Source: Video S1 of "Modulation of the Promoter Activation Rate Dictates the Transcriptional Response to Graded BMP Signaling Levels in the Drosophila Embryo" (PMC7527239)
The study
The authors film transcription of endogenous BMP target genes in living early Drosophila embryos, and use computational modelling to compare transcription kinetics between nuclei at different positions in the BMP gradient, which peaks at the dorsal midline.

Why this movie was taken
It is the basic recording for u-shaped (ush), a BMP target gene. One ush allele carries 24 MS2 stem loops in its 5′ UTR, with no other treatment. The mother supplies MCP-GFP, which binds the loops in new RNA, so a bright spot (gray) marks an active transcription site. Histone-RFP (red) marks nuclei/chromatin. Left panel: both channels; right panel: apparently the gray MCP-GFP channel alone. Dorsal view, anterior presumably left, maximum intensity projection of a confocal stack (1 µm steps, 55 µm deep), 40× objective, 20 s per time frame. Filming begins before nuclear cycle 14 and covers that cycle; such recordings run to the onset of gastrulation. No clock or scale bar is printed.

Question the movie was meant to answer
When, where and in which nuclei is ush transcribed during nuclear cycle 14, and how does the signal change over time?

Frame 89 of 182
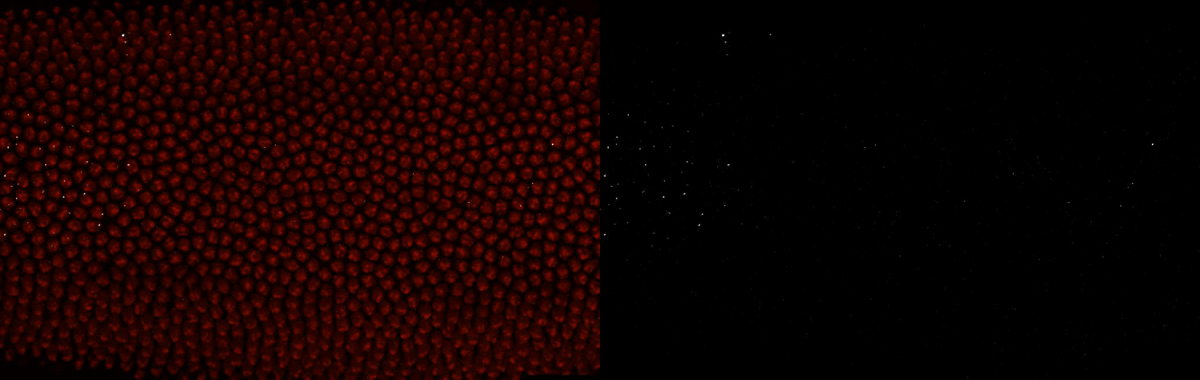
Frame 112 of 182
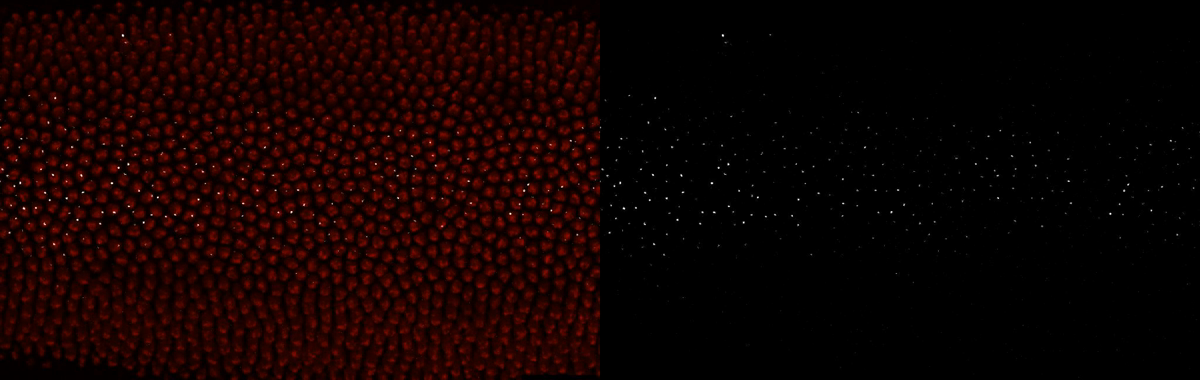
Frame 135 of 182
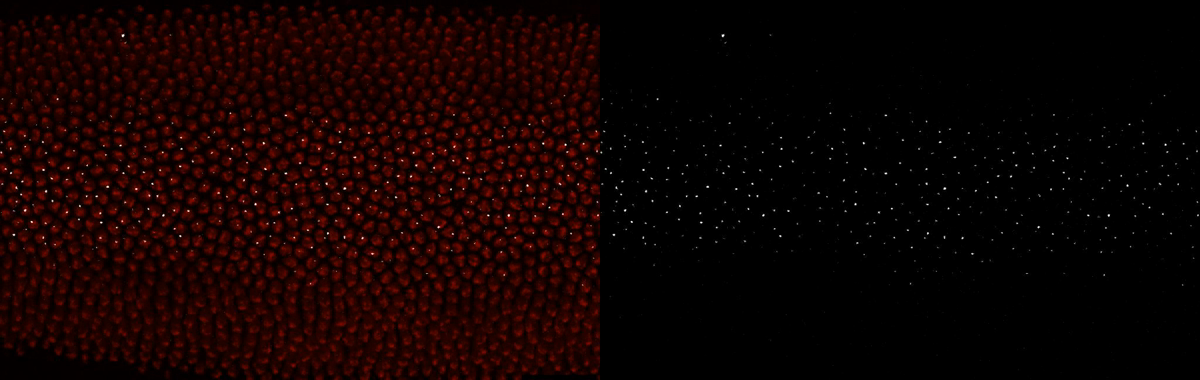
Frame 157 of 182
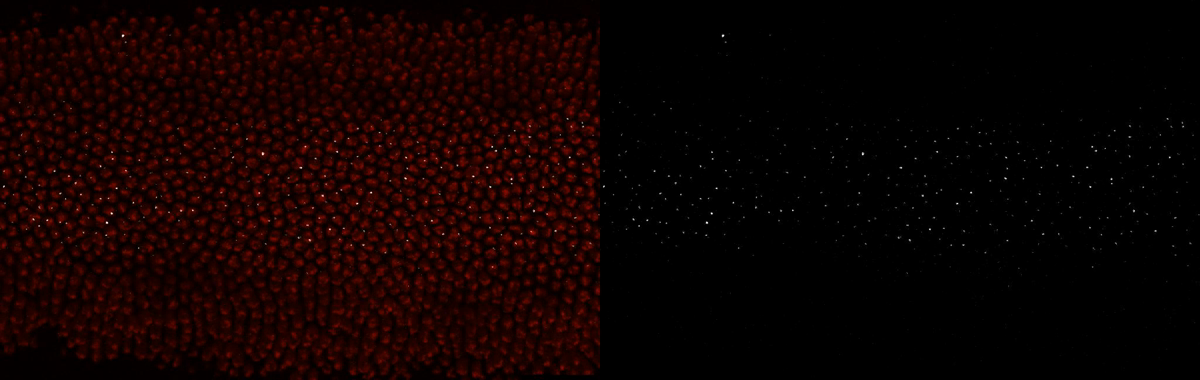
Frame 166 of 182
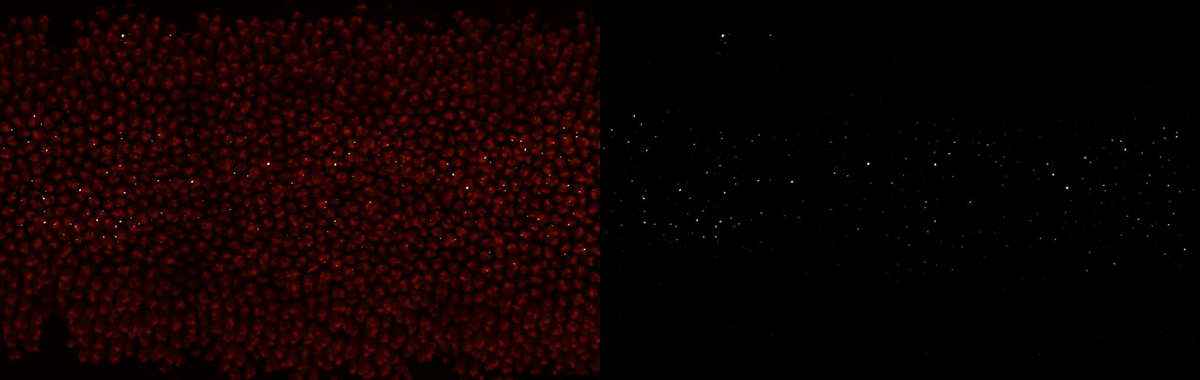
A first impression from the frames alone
The rear border of the early anterior ush cluster lies where a transverse gap later splits the band, close to the second fold. Frames: at onset (88-104) dense spots end fairly abruptly about ten nuclei behind the presumed anterior edge. The band then fills (112-140). From about frame 150, clearest in 157-171, a transverse strip a few nuclei wide near the same axial level is poor in spots, leaving an anterior cluster and a posterior field. The shallower second pair of notches appears near this level in 171-182. Inference: the band may consist of two axial modules with different timing, for example separate enhancers or an axial co-activator or repressor, rather than one uniform BMP readout. Alternatively, nuclei in a forming dorsal fold may sink and lose signal. The gap seems to start before the fold is obvious, and the early border cannot come from folding. The notes treat the anterior lead and the fold separately and do not link them.

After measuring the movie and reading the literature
Early anterior ush border misses the later gap
In this one fly embryo the gene ush switches on first at the front of its stripe and later goes quiet in a cross-strip near a forming fold, but following the nuclei puts these two places several nuclei apart, and what empties the strip is not settled.

Depth of the gap nuclei, wild-type replicates and axial markers are the tests this finding needs. None is available. The one cross-movie test possible came out inconclusive.

The first reader joined two events: an early anterior ush cluster with a sharp rear edge, and a late cross-gap near a second fold. Both events are present in this embryo. The join is not supported.

At frames 90-98, the 50 front band nuclei show spots 53-78% of the time per bin, against 32% or less behind. The edge stays near x=106-127 from frame 84 to 104. The mitotic wave covers about 5 of the roughly 15 frames of lead.

At frames 160-170, 24 nuclei at x=195-245 are on in 29 of 264 nucleus-frames, against 35% in front and 30% behind. Fresh detection without tracking agrees, though x=270-300 is as empty. The gap lies just behind the second pair of notches, far behind the cephalic furrow.

Tracking places the edge at 99 and the gap at 220. Their separation is 116 pixels, about nine columns, with a lower limit near three; only 1% of resamples fall within two columns. Gap nuclei start no differently from their neighbours, and onset does not predict offset.

Some results pull the other way. By frames 100-108 a second shoulder falls at x=200-240, and that window widens the separation to 1-204 pixels. In st2-dpp and hnt>ush the early edge and late trough lie too loosely to separate; yet trough nuclei there started early, so no fixed relation to onset appears. Both genotypes are altered.

What empties the strip is open. Dimming plateau spots by the measured red loss predicts 64% occupancy, not the 15% seen, which favours shutdown. But occupancy follows red loss strongly (rho 0.54), surviving spots are dimmer, the strip was already slightly low on the plateau, and tracking falls to 77% by frame 170. This clipped projection cannot decide between shutdown and sinking.

The paper calls ush largely uniform along the axis, plots onset only for the anterior box, and stops as the furrow begins. Figures 3-6 show no gap or fold. Axial stripes over a BMP response are described for pnr. What remains is an anterior lead, cause unknown, and a late strip beside a fold in one embryo.

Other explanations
Two axial modules sharing a border (first reader): about 12%. For: the f100-108 shoulder, early and late occupancy correlate over the whole band (rho 0.60, p=0.03, 13 windows), and 9-20% of resamples within two columns in the two other embryos. Against: 1% in this movie; correlation absent behind x=190 (rho 0.12, p=0.77); in the other two embryos trough nuclei were early starters.

Fold depth, optics or lost tracking as a main cause of the gap: about 45% (this concerns the gap alone and can hold with the best reading). For: strongest red loss in the strip (0.67 at f166), rho 0.54 tracked and 0.31 untracked, and a lower threshold raises f164 occupancy from 0.21-0.23 to 0.37-0.38. Against: attenuation test; lower-threshold gap still below most flanks; untracked detection also shows it.

Chance in one embryo: about 15%. For: x=270-300 is as empty and the position interval is wide. Against: p=0.008.

Mitotic wave as the whole cause of the lead: about 10%. Against: checks.

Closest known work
PMC7527239 (opened): nearest; same movie and gene. Partly plots the anterior onset (S1E). Left as new: the lead over the posterior field, and the late strip by the second fold, in one embryo.

PMC11381920 (opened, passages): says pnr, another BMP target, has a dorsal patch plus six AP-modulated stripes, partly separable by enhancer, citing Liang et al. 2012. Same: axial modulation over a BMP response. Differs: gene, end-on reporter imaging, no loss at a fold in the passages read.

PMC12527948 (opened, one passage): slp1 and eve demarcate the head-trunk boundary, where the cephalic furrow forms; nothing on ush seen.

PMC3347688 (Liang et al. 2012): tried, not available, not read. PMC7982776: abstract only, MS2 protocol.

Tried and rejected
Shared border by tracking: rejected for this movie (1% of resamples within two columns), not settled in st2-dpp or hnt>ush. My first draft read the other movies as 0 of 5 showing the link; raw counts put early edge and trough close in both, and tracking left it unresolved, so that claim is withdrawn. Onset predicting offset: no correlation. Mitotic wave alone: too small. Debris removed; no identical consecutive frames. Literature searches for ush axial modulation or dorsal-fold position gave no direct match.

